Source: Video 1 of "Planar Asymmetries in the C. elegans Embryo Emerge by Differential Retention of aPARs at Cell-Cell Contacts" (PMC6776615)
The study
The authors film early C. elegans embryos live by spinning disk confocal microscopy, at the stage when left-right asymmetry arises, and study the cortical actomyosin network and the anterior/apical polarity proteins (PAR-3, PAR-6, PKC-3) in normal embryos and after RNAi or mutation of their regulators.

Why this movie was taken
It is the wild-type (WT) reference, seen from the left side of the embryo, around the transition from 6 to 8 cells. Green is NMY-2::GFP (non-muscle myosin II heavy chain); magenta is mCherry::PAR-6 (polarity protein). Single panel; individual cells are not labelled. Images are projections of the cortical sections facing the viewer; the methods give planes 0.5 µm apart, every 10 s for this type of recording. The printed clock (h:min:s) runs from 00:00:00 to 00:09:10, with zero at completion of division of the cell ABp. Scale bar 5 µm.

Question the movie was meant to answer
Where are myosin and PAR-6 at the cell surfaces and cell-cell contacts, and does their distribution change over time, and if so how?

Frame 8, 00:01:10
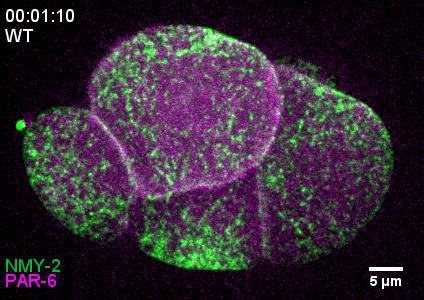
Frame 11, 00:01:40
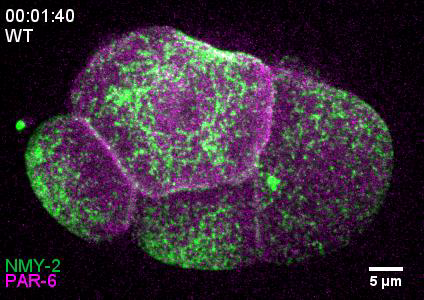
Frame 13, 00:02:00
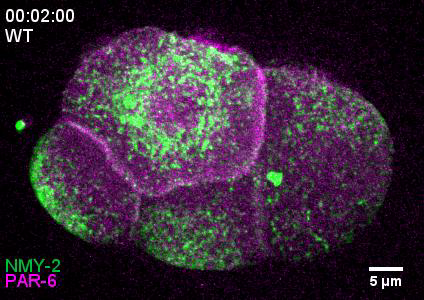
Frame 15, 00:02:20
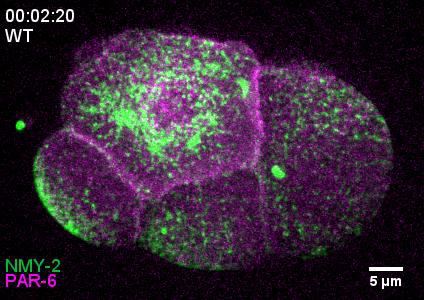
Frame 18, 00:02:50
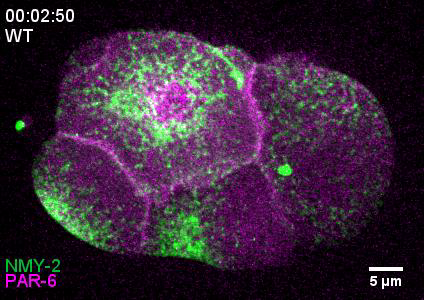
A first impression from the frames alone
PAR-6 fills the myosin-poor hole of a converging ring, and the hole exists before the PAR-6 patch. Seen: the ring's centre is myosin-poor by 01:10-02:00, before distinct PAR-6 appears there at 02:20-02:50. Foci then converge without forming a persistent solid central myosin focus, and the two proteins overlap mainly at their interface. Established: in the one-cell embryo, anterior PARs and myosin move toward the same anterior domain. Inference: here the proteins become nested. Early PAR-6 is unlikely to be what first clears the centre, but it may later help disassemble arriving myosin at the domain edge. Flow could deliver PAR-6, or it could be recruited locally.

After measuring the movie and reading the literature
Polarity protein fills centre of myosin ring
In one cell of the early worm embryo a myosin ring closes inward and a polarity protein then gathers in its dimmer centre, which the authors already report; whether the early dim centre is a real gap or partly the unimaged top of the cell cannot be settled from these movies.

What cannot be tested comes first: no z-stacks are available to show whether the top of ABpl was imaged, 10 s frames do not allow PAR-6 clusters to be followed, and nothing here tests whether PAR-6 removes myosin.

What is seen is clear, in one wild-type ABpl. A myosin annulus closes from about 6-8 um to 3.4-4.1 um in radius. Its centre is dimmer by 01:10-01:50, also when centred on the cell rather than on the hole. PAR-6 starts to rise there at about 02:10 and is a core by 02:50. The two end nested with graded overlap; myosin foci are not absent inside. Before the ring, myosin is almost flat, so the hole appears because myosin builds up around it, not because the centre is cleared.

A PAR-6 patch is not needed for the hole: cdc-42 RNAi (1 movie) keeps it without central PAR-6 contrast, and pac-1 (1 movie) has it with very little. Other polarity proteins are not excluded, as PAR-3 fills the centre in both genotypes.

The order does not generalise. In Video 2, neither right-side cell has an early hole at a fixed centre. In ABar PAR-6 arrives while myosin is still there, and myosin falls later; in ABpr the two peaks stay together. The printed ABpr example in Fig S1C does look dim-centred, so one movie should not be over-read.

Missing apical planes may deepen the early hole. For: fewer central foci in gsk-3 RNAi at frames 22-38 with a nucleus-like disc, fewer in wild type before the ring, and a dark early centre for PAR-3. Against: no deficit in gsk-3 at the time of the wild-type hole, no early dark centre for PKC-3, an indecisive random-point control, and the Methods statement that the PIV stacks span the apical cortex. I put it at about even odds as a main contributor. The plain account, myosin not yet arrived and PAR-6 following on the flow, fits best.

The source paper already reports this: ring, central PAR-6 with a 50 s lag, unmixing, contrast with the zygote, flow-impenetrable domain, mutant rings and collapses, shown in Figs 1, 4, 8, S1 and S3. In the mouse 8-cell embryo actomyosin likewise polarises first and then rings the Par domain. What is left is a caution on imaging depth and a one-movie difference in order between cells.

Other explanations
1. An actively kept myosin-free medial zone before PAR-6: about 15%. For: hole without PAR-6 in 2 of 2 mutant movies. Against: no clearing is seen, since the centre never dims below its frame 1-5 level as the ring forms; 0 of 2 right-side cells have it.
2. PAR-6 clears the centre from the start in ABpl: under 5%, by order and both mutants. But in ABar the order differs: PAR-6 rises by frames 18-20 (146-174) while central myosin is still 128-167, and central myosin falls to 66-71 (against 124 at 1.5-3 um) only in frames 32-35. There PAR-6-linked clearing is possible.
3. PAR-6 later helps exclude or disassemble myosin: untested, about 40%. For: ABar order; in pac-1 the centre fills (160 against 109, frame 25); ring collapse in 22% of cdc-42 and of pac-1 embryos (n=9 each, paper). Against: the other 78%; the cdc-42 movie keeps its hole; ABpr keeps myosin and PAR-6 peaks together (205 and 225, frame 28).
4. Flow delivery against local recruitment of PAR-6: about 65% flow. PKC-3 and PAR-3 puncta start off-centre and the paper's PAR-3 PIV is centripetal; PAR-6 itself was not tracked, and dome geometry could give the same look.
5. Saturation, compression, drift: under 5%.

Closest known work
PMC6776615 (source, opened): same cell, ring, lag, central PAR-6, unmixing, mutants and contrast with the zygote. Left over: no explicit argument that the hole precedes PAR-6, and the reversed order in ABar.
PMC5640629 (mouse 8-cell, opened in passages): actomyosin polarises first, then Par proteins, with actomyosin forming 'a ring structure around the Par-enriched domain'. Same order and nesting, different animal; there an apical network precedes the ring.
PMC8641948 (fly neuroblast) and PMC3583717 (worm gastrulation): search abstracts only, not opened; apical flows, no nesting mentioned.

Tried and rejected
My first account named the right-hand cell of Video 2 ABpr; Fig S1F shows it is ABar, and ABpr is the left one. My first gsk-3 counts were centred on the darkest point, a bias; redone at the cell centroid. The random-point control is weakly informative. Green texture could not tell cytoplasm from foci-poor cortex. Innermost bins are noisy. A fixed centre for the Video 2 cells ignores small movements. PAR-6 cluster tracking not attempted; ect-2 movie not opened (limit of five).

